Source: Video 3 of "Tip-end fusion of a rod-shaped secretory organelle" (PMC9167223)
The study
The authors film primary human umbilical vein endothelial cells (HUVEC) to learn how Weibel-Palade bodies (WPB), elongated organelles that store von Willebrand factor (VWF), fuse with the plasma membrane, and which proteins take part. One candidate is Slp2-a, an effector of the WPB protein Rab27a with C-terminal C2 domains that bind negatively charged lipids.

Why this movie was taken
It follows full-length (wild-type) Slp2-a in living cells during stimulated exocytosis; a companion movie uses a version lacking the C2 domains. Cells express Slp2a-wt-GFP (green) and VWF-RFP (red, the WPB cargo, marking the organelles); overlap appears yellow. Single-panel confocal time-lapse. Histamine (100 µM), which triggers WPB exocytosis, is added during acquisition; the moment of addition is not marked. Playback is 12 frames per second; the real frame interval is not stated, and no clock or scale bar is visible in the frames supplied.

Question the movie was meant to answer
How is Slp2-a distributed relative to the VWF-marked organelles before and after histamine, and does its distribution change?

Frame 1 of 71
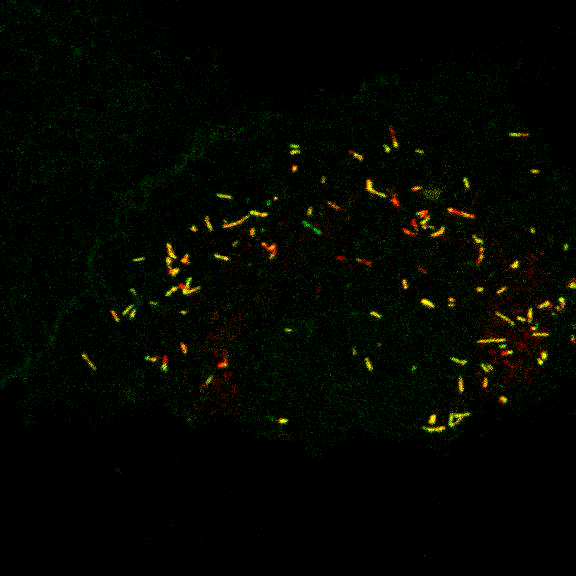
These endothelial cells store von Willebrand factor (VWF) in Weibel-Palade bodies, whose rod shape comes from VWF multimers packed into parallel tubules. From other work, Rab27a on the mature organelle recruits effectors such as Slp2-a, whose C2 domains can bind negatively charged lipids of the plasma membrane, so the protein could link organelle to membrane. Histamine acts through its receptor to raise cytosolic calcium, which drives fusion and VWF release. The movie asks whether full-length Slp2-a stays on the organelles or moves when that happens.

The cell appears to be at rest, with its store intact: dozens of separate rods and short rodlets are scattered through it, and nothing in this single frame indicates fusion. Slp2-a is already concentrated on most of them, overlapping VWF along their length. The ratio varies; some rods are VWF-rich with little Slp2-a, perhaps because they are less mature or carry less Rab27a, while a few show mainly Slp2-a. Only a weak Slp2-a signal lies elsewhere, as a diffuse haze and a faint band along what is probably the border with a neighbouring cell, so a small pool may be cytosolic or at the plasma membrane. Hazy VWF patches are probably cargo in the ER or Golgi, or out-of-focus organelles.

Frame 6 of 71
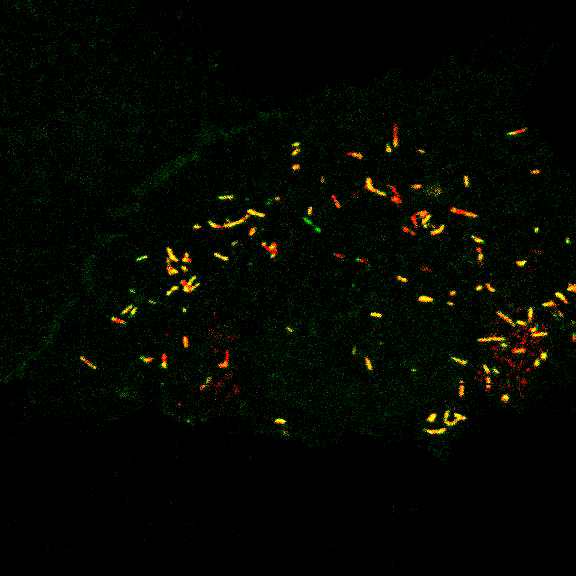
The cell still holds its store: almost every rod from the first frame can be found again close to its earlier place, and none swells, rounds up or loses its VWF in a way that suggests fusion. Either histamine has not been added or its response has not yet reached the organelles.

The organelles mostly jiggle and pivot. A rod near the cell's left flank swings round to lie end to end with a longer one, and several others turn noticeably without travelling far. Such confined motion suits organelles held loosely in cortical actin; in other work, Rab27a, MyRIP and myosin Va anchor them there. Slp2-a may add a membrane tether, but the motion alone cannot show this.

Slp2-a remains on the same rods, including the one with almost no VWF. VWF gains relative to Slp2-a on most rods at once, which could be a display or detection effect; with no clear rise at the cell border or in the haze, it is not evidence of Slp2-a leaving.

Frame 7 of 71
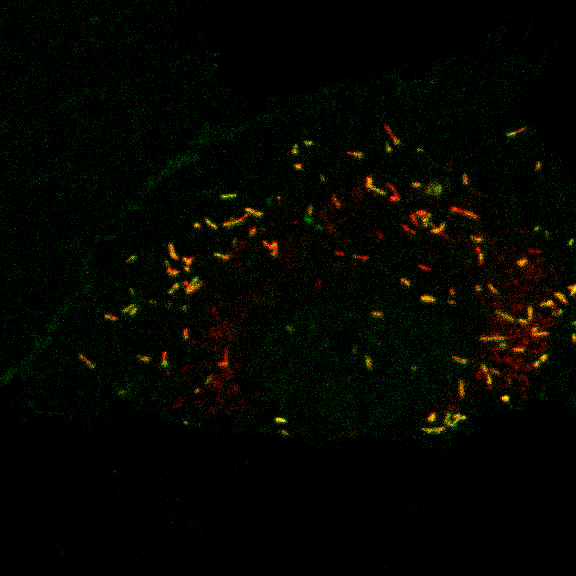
The optical section now cuts a different depth of the cell, probably slightly deeper, and the store is still essentially intact. Nearly every rod persists in place, but many look softer and dimmer together, while hazy VWF strengthens in patches around a central area that has Slp2-a haze but almost no VWF, probably the nucleus. This VWF is likely ER or Golgi cargo, or out-of-focus organelles, rather than secreted protein. Adding histamine could have disturbed focus, or the cell could have begun to contract, but neither can be confirmed.

The rod that lay end to end with a longer one on the left flank has separated, so the two were probably only touching.

Slp2-a stays on the rods. Its weaker signal there accompanies the focus change, so it does not show dissociation. The Slp2-a-rich rod now appears as two soft spots, and a rounded Slp2-a patch near the upper cluster is clearer; it was faintly present before, so it cannot yet be called a fusion site.

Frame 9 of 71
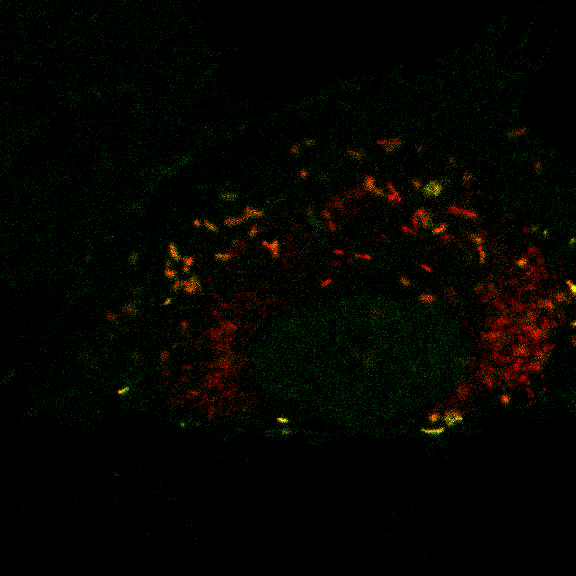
The cell's store is still mostly there, but the optical section has moved further into it, probably away from the basal cortex to the level of the nucleus. The nucleus is now clear, holding a diffuse Slp2-a-GFP signal and almost no VWF. This haze could include freed GFP, since the full-length fusion is probably too large to enter passively. VWF on either side resolves into a mottled network, probably ER or Golgi cargo.

Rods that lay across the nucleus and over the right-hand network fade together, while a faint one at the lower left and others along the lower edge sharpen. The organelles therefore lie at different depths, and this disappearance is not evidence of exocytosis.

Many remaining rods have less Slp2-a relative to VWF, but the lower-edge rods keep a strong signal, arguing against wholesale dissociation. The rounded patch near the upper cluster brightens and now clearly contains VWF as well as Slp2-a; it could be a swollen organelle, but refocusing could also explain it.

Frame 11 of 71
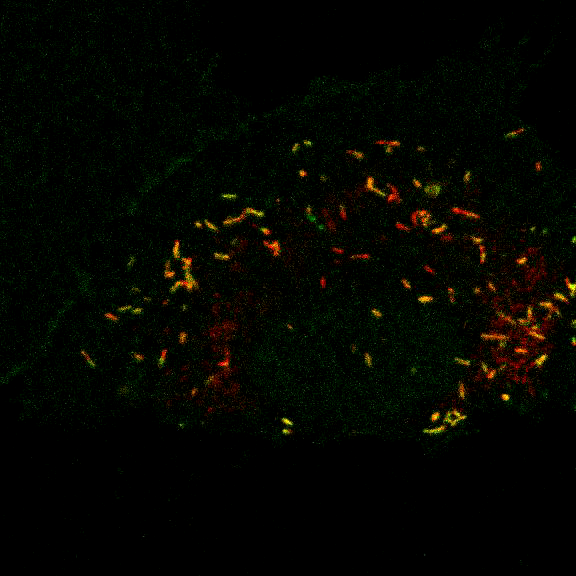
The focal plane has returned close to its earlier depth, and the store proves to have survived: rods across the nucleus and the right-hand network reappear sharply, mostly where they were before, while the VWF mottling on both sides and the nuclear Slp2-a haze recede. Their disappearance was therefore optical, not exocytosis. The rod at the lower left, sharp only in the deeper section, now blurs almost away, as expected if it lies at another depth.

Slp2-a again coats most rods, so its apparent drop relative to VWF was also largely optical. The faint border band returns with the same focal shift, so it is not evidence of translocation to the plasma membrane.

The rounded Slp2-a and VWF patch near the upper cluster is different: it dims but stays round while its neighbours sharpen into rods. A swollen organelle, perhaps one that has fused, becomes more plausible, but with no visible collapse or VWF release this remains a guess.

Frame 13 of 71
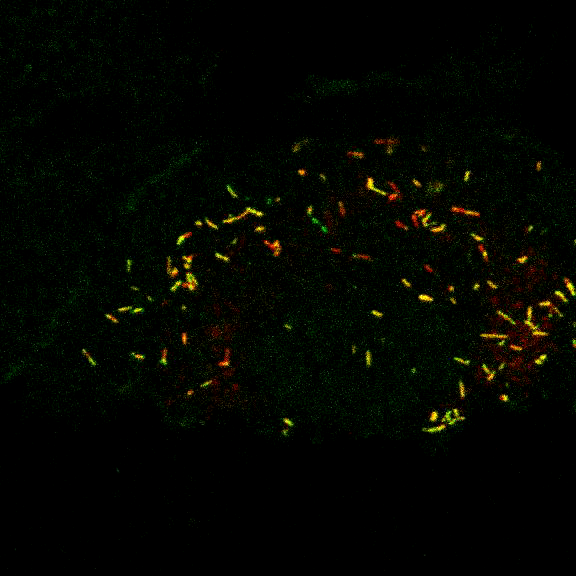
The cell keeps nearly all of its store, and Slp2-a still coats it: rods over the nucleus and the right-hand network sharpen further, and Slp2-a gains relative to VWF on most of them. This extends the recovery seen as focus returned and argues against release of Slp2-a. The ring-like clusters at upper right and lower right now resolve into separate short rods, so they were packed organelles rather than swollen ones.

Individual organelles still pivot. One above the left cluster seems to have swung and shifted, with VWF dominating at one end and Slp2-a at the other, perhaps uneven coating or movement between channel readings.

Two rods are no longer seen: one near the upper right margin and a VWF-rich one above the nucleus. Other organelles along the upper margin blur, so focus could explain the first; the second may have drifted out of plane or fused. The rounded patch fades but stays round, without visible VWF release, so exocytosis remains unproven.

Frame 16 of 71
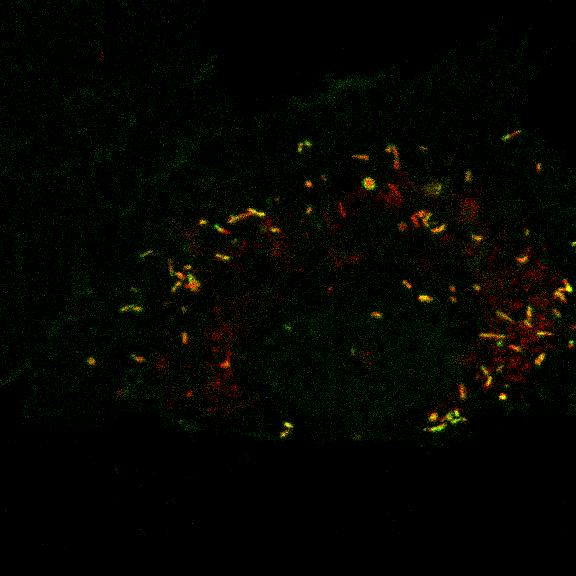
Histamine has very probably now reached the secretory machinery, because organelles at about six separate sites change shape in one interval, between frames 13 and 14, while rods beside them stay sharp. A focus change cannot easily do that. In other work, most fusions follow almost immediately after histamine [PMC7442956], and a fusing organelle collapses from a rod to a swollen spheroid within a fraction of a second as its VWF tubules lose order [PMC4169479].

The bent organelle above the nucleus becomes a sphere with a VWF core and a Slp2-a rim, a rod on the left flank also rounds, and a rod at the nucleus's right edge becomes a round Slp2-a spot with little VWF. A VWF-rich cluster near the left cluster turns into a cloud around a Slp2-a spot, and rods at the lower left and above the right-hand network give way to VWF patches. By frame 16 two more VWF-rich rods, one beside the upper cluster and one above the nucleus, have become VWF clouds with almost no Slp2-a, while the Slp2-a spots at the nucleus's edge and inside the left cloud have gone. Slp2-a therefore stays on some collapsing organelles at first, then disperses or leaves the focal plane. A Slp2-a-rich pair above the nucleus also vanishes, without a VWF cloud.

Most unfused rods keep Slp2-a, and no plasma-membrane gain follows yet. A rod reappears at the upper right margin, so its earlier loss was probably optical.

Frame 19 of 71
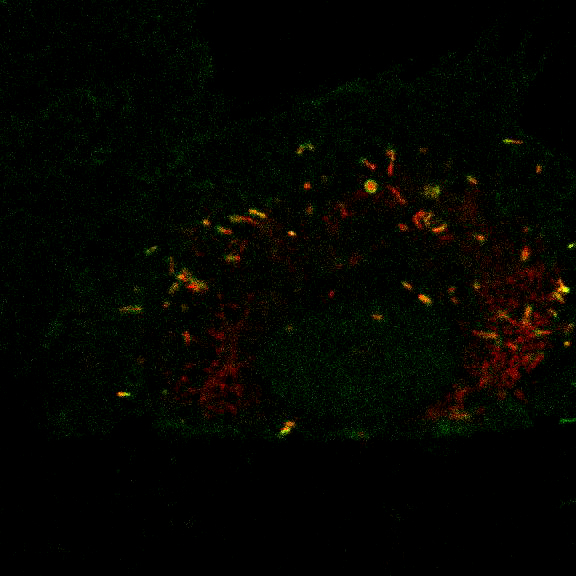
The burst of shape changes slows, but its products remain. The sphere above the nucleus keeps its size, VWF core and Slp2-a rim, so it has swollen without yet emptying. VWF patches linger at the lower left, beside the upper cluster and above the nucleus, where rods stood before, with little Slp2-a; they are probably released multimers still held at the cell surface. The rounded body on the left flank fades and is gone by frame 19, losing both proteins, although focus may contribute. A VWF-rich organelle beside the sphere that had looked hazy is again a clear rod, so that haze at least was not all secretion.

The section also moves deeper: the nuclear Slp2-a haze and flanking VWF network sharpen together while rods along the right and lower right dim or vanish, repeating the earlier pattern. A group of strongly coated rods at the lower edge is lost in one step, leaving VWF haze and a Slp2-a haze at the margin. Blurred organelles, membrane or fusion could each explain that, so it does not establish transfer to the plasma membrane.

Slp2-a falls relative to VWF on many rods, as in the earlier deep section, so dissociation remains unproven.

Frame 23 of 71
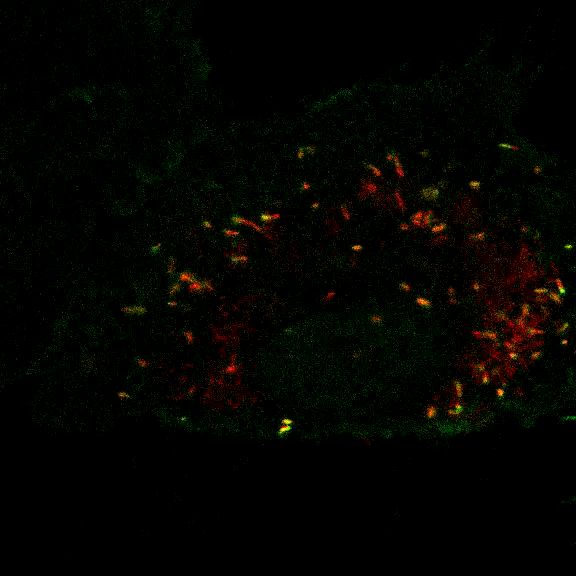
The rounded organelle above the nucleus completes the clearest exocytosis of the movie. Its Slp2-a rim goes abruptly between frames 20 and 21, leaving first a compact VWF core with a faint halo and then a broader, ragged VWF cloud with almost no Slp2-a, while rods beside it stay sharp. It had probably swollen after its pore opened and then collapsed into the plasma membrane, leaving VWF unfurling outside. Slp2-a thus disappears before the cargo does, by spreading into the membrane or detaching into the cytosol; no local Slp2-a patch shows which.

Below it, a small organelle carrying both proteins leaves the left-hand rods and crosses the region above the nucleus in steady steps, covering several times its own length by frame 23. Such a directed run is probably motor-driven; in other work, long WPB runs need microtubules [PMC4760305].

At the lower edge two organelles return as the section shifts, so part of that loss was optical, but the long rod at the margin does not. Slp2-a haze stays along the margin there, compatible with membrane or an out-of-focus pool. Most intact rods keep Slp2-a, and the other rounded patch persists.

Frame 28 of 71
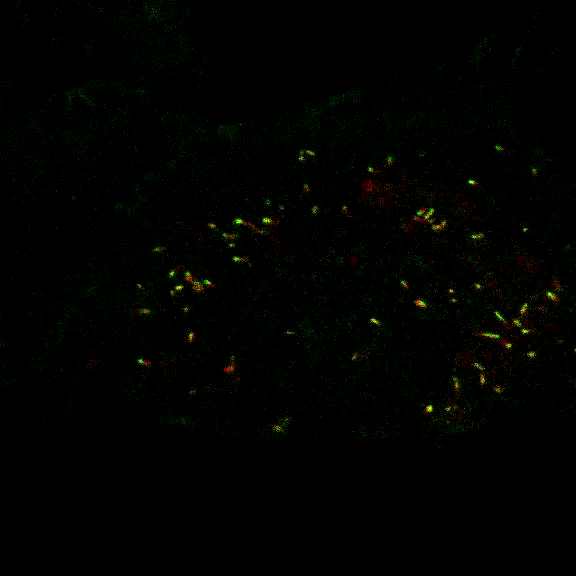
The cell still holds a large store, and the great change is again one of depth. The travelling organelle above the nucleus slows, and the others mostly jiggle in place while the section stays deep; then it jumps abruptly, probably toward the basal cortex. The nuclear haze and flanking VWF network vanish, and sharp, Slp2-a-coated rods appear across both flanks, so the low Slp2-a relative to VWF was largely optical. Even so, fewer organelles are resolved than just before the burst, about 70 against 95, and they look shorter; fusion must account for some of this, depth for the rest. Among the upper left rods, Slp2-a now often sits at one end with a VWF-rich tail behind it, which may be a tip facing the membrane or a tilted rod cut by the section.

The ragged VWF patch above the nucleus survives the shift without Slp2-a, and so do the VWF cloud beside the upper cluster and a dim round spot above the nucleus. Each lies where a rod changed into a cloud during the burst, so they are probably lingering released cargo. The travelling organelle and a VWF-rich rod over the nucleus are lost at the jump, most simply because they lie at another depth. The rounded Slp2-a and VWF patch near the upper cluster also disappears then and could have left the focal plane.

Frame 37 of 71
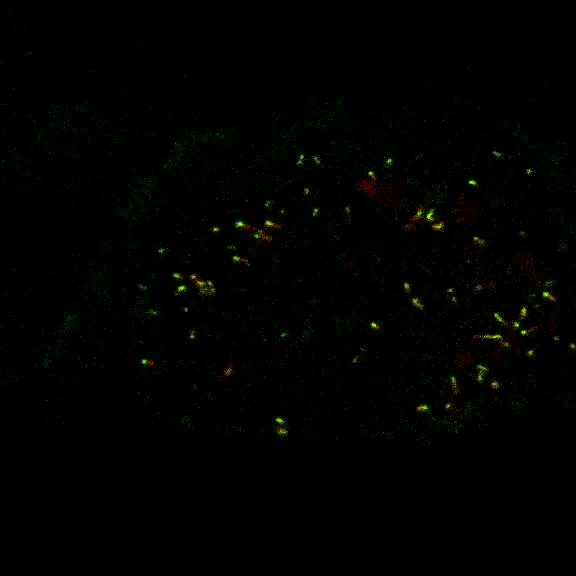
The cell stays largely quiet, and its basal store is retained: rods pivot and shift slightly, with little sign of fresh fusion. The central right-hand rods and the lower-right network stay recognisable throughout, and a blurred pair at the lower margin separates into two Slp2-a-coated organelles. A small Slp2-a-rich one near the right margin fades, but without a VWF cloud it may simply have left the focal plane. The secretory response was therefore brief and partial: a burst used the organelles that were probably docked and primed, and those left behind respond sparsely or not at all.

Slp2-a and VWF dim together across the cell and then recover, so this is not dissociation. The VWF patch above the nucleus still lacks Slp2-a, consistent with slowly dispersing released multimers after membrane collapse. The haze beside the upper cluster marks another rod lost in the burst and behaves the same way, while the dim spot above the nucleus, left by a third, wanes. The faint Slp2-a haze at the left border changes pattern and may rise slightly relative to the rods, too little to show transfer to the plasma membrane.

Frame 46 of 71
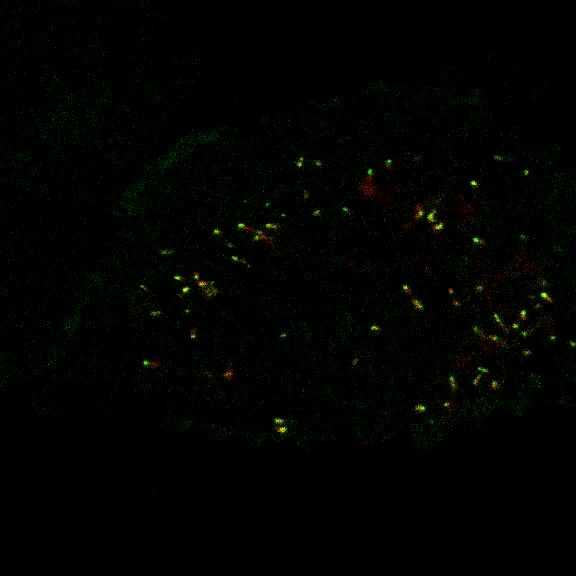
The cell keeps most of its remaining basal store, but one organelle now changes in a way that could be exocytosis. The long rod in the lower-right network first keeps Slp2-a mainly toward one end, with a VWF-rich tail, then loses its straight outline and gives way to two Slp2-a spots with diffuse VWF around them. Its neighbours remain recognisable, so a whole-section focus shift explains this poorly. Its VWF may be unfurling after fusion, but the rod could also have tilted or been two overlapping organelles, and VWF haze was already nearby.

The VWF patch above the nucleus loses much of its faint flank while its core persists, consistent with slow dispersal of released multimers. Slp2-a strengthens on a spot at its edge, but that organelle was already there.

A Slp2-a band along the upper-left cell border strengthens late, while the rods' own signal hardly changes. A non-organelle pool may therefore be growing at the membrane there. The band has come and gone before, so focus or a membrane fold could still explain it, and nothing shows that the protein came from the organelles.

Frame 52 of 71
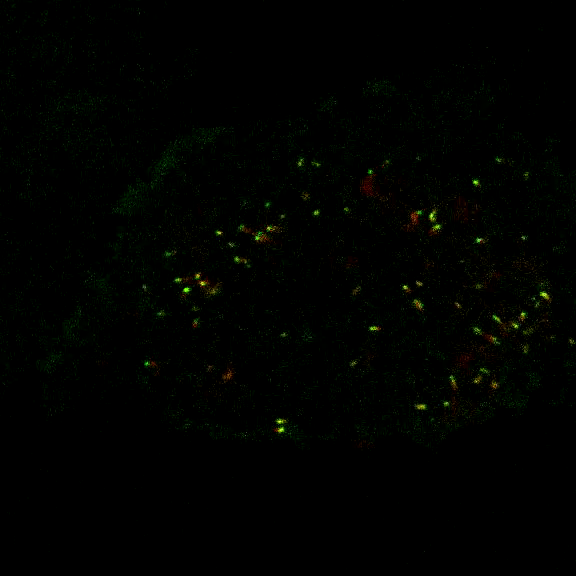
The cell keeps its basal store and shows no convincing new exocytosis. My suggested fusion in the lower-right network now looks doubtful: the two spots sharpen into a Slp2-a-coated rod lying beside a VWF-rich one with Slp2-a at its end, so they were probably two overlapping or tilted organelles.

Most organelles stay confined, but a small one right of the nucleus leaves its neighbour as another appears nearer the nucleus. This could be a short run along a microtubule, or two organelles changing depth during a brief focal shift that dims most rods and then reverses. Over the nucleus, a faint organelle also comes into view. A small Slp2-a spot near the right margin does not return, but leaves no VWF cloud.

The VWF patch above the nucleus persists without Slp2-a across it, fitting slow clearance of released multimers. Full-length Slp2-a remains on nearly all intact organelles. The upper-left border band dims and recovers with them, but it stays broader and, relative to the rods, stronger than in the first frames, so a membrane-associated pool may be increasing.

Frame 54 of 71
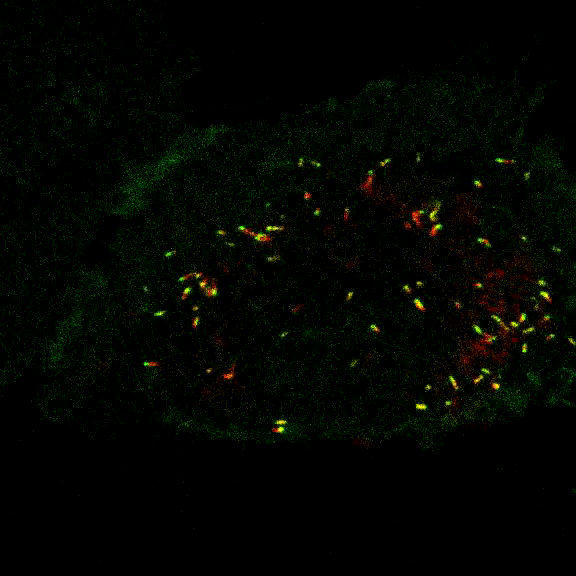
The cell retains its basal store, and nothing here looks like fusion: nearly every organelle visible before the pause is still near its place and still carries both proteins. After one interval with almost no change, rods across the cell sharpen together and VWF haze returns in the right-hand network. This is probably refocusing or recovered signal, so the haze is likelier ER, Golgi or blurred organelles than a burst of secretion. A soft Slp2-a and VWF patch is again visible close to where the rounded one near the upper cluster was lost, so that loss was probably optical.

Slp2-a also strengthens over the thin cell periphery and along the border. The jump itself is shared with the rods and the neighbouring cell, but the level reached is not: the left border is now brighter and broader than in the first frames, nearly twice as bright, while the rods and the neighbouring cell are no brighter than they were then. This supports a real gain of Slp2-a at the membrane during the movie. Cell flattening or an overlapping border could add to it, and its source is not shown.

The VWF patch above the nucleus now looks compact and elongated, with Slp2-a at one tip, so it could include a VWF-rich organelle as well as released cargo. A few rods have pivoted, including one right of the nucleus, as expected for loosely tethered organelles.

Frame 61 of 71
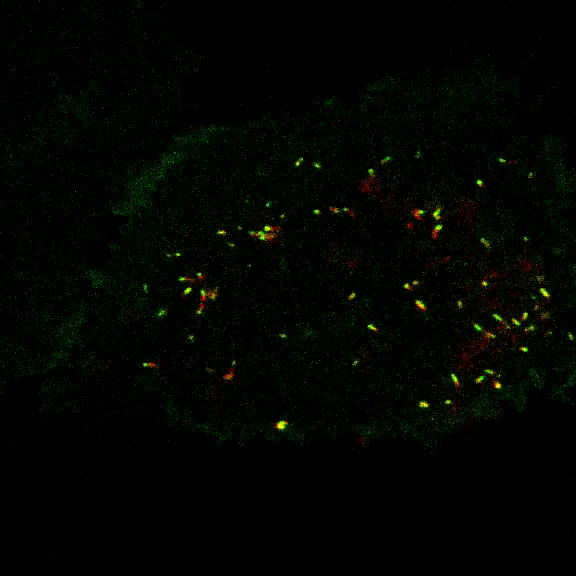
The cell still holds its basal store, and its organelles mainly rearrange rather than secrete. Above the nucleus, one VWF-rich rod pivots; a neighbouring organelle then disappears as another appears between that rod and a Slp2-a-rich spot, making a row of three. This could be a short, probably motor-driven run, or two organelles changing depth. A long rod beside the upper-left cluster swings or draws into it, again without losing VWF.

The two organelles at the lower margin close up over several frames into one rounded body that keeps strong Slp2-a and VWF. Close overlap is likelier than swelling, though organelle-organelle fusion cannot be excluded. Two small organelles, below the upper-left cluster and at the lower right, vanish without a VWF cloud, so exocytosis is unproven.

The VWF patch above the nucleus becomes diffuse again and separates from its Slp2-a spot, so my suggestion that it contained an organelle weakens. Slp2-a stays on intact rods, often stronger toward one end. The peripheral pool dims, as the rods do, but the left border band keeps its lead over the first frames.

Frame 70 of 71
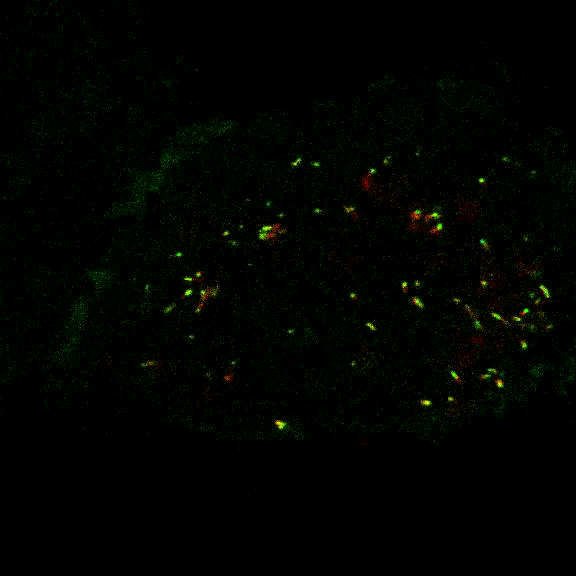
The cell ends the movie still holding its basal store, and its organelles rearrange without a clear secretory event. In the right-hand network, two neighbouring rods lose their arrangement: the VWF-rich one fades, and the Slp2-a-rich one swings steeply to line up with a faint trail reaching a small organelle toward the nucleus. With no rounding or new VWF cloud, this is probably reorientation and movement between depths, perhaps motor-assisted, rather than fusion. The row of three above the nucleus returns to two, so my suggested short run there is weaker.

A small organelle at the right margin vanishes without a cloud, leaving exocytosis unproven. The VWF patch above the nucleus persists beside its Slp2-a spot, consistent with lingering released cargo.

Slp2-a still marks nearly all intact rods. The peripheral haze dims together with the rods and the neighbouring cell, probably from bleaching or focus, but the left border band stays distinct and remains stronger relative to the rods than before the burst. It is probably a membrane-associated pool that has grown, although nothing here shows that the protein came from fused organelles.

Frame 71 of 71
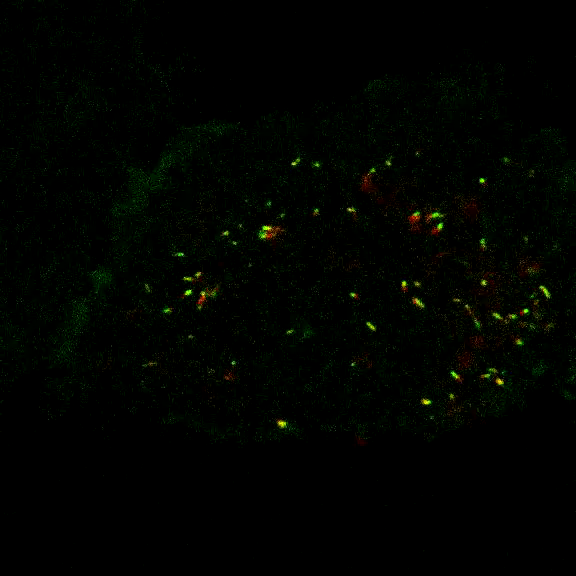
The cell changes little in this last interval and still holds its basal store: nearly every organelle keeps its place with both proteins, and none rounds up or gives way to a new VWF cloud. A few pivot, including one along the right side that turns upright, while a rod below the left cluster shortens to a compact spot, probably by tilting. This fits organelles that are loosely held rather than fusing.

The trail in the right-hand network now looks more continuous with its Slp2-a-rich end. It may therefore be one long, tilted organelle or several aligned end to end, so my suggestion of motor-assisted movement there weakens.

The VWF patch above the nucleus persists beside its Slp2-a spot, and the left border band is still broad. Full-length Slp2-a thus ends the movie on most intact organelles. It was lost from the organelles that collapsed in the burst, most clearly from the sphere, and a larger share lies at the cell border than at the start; whether the second follows from the first is unresolved.

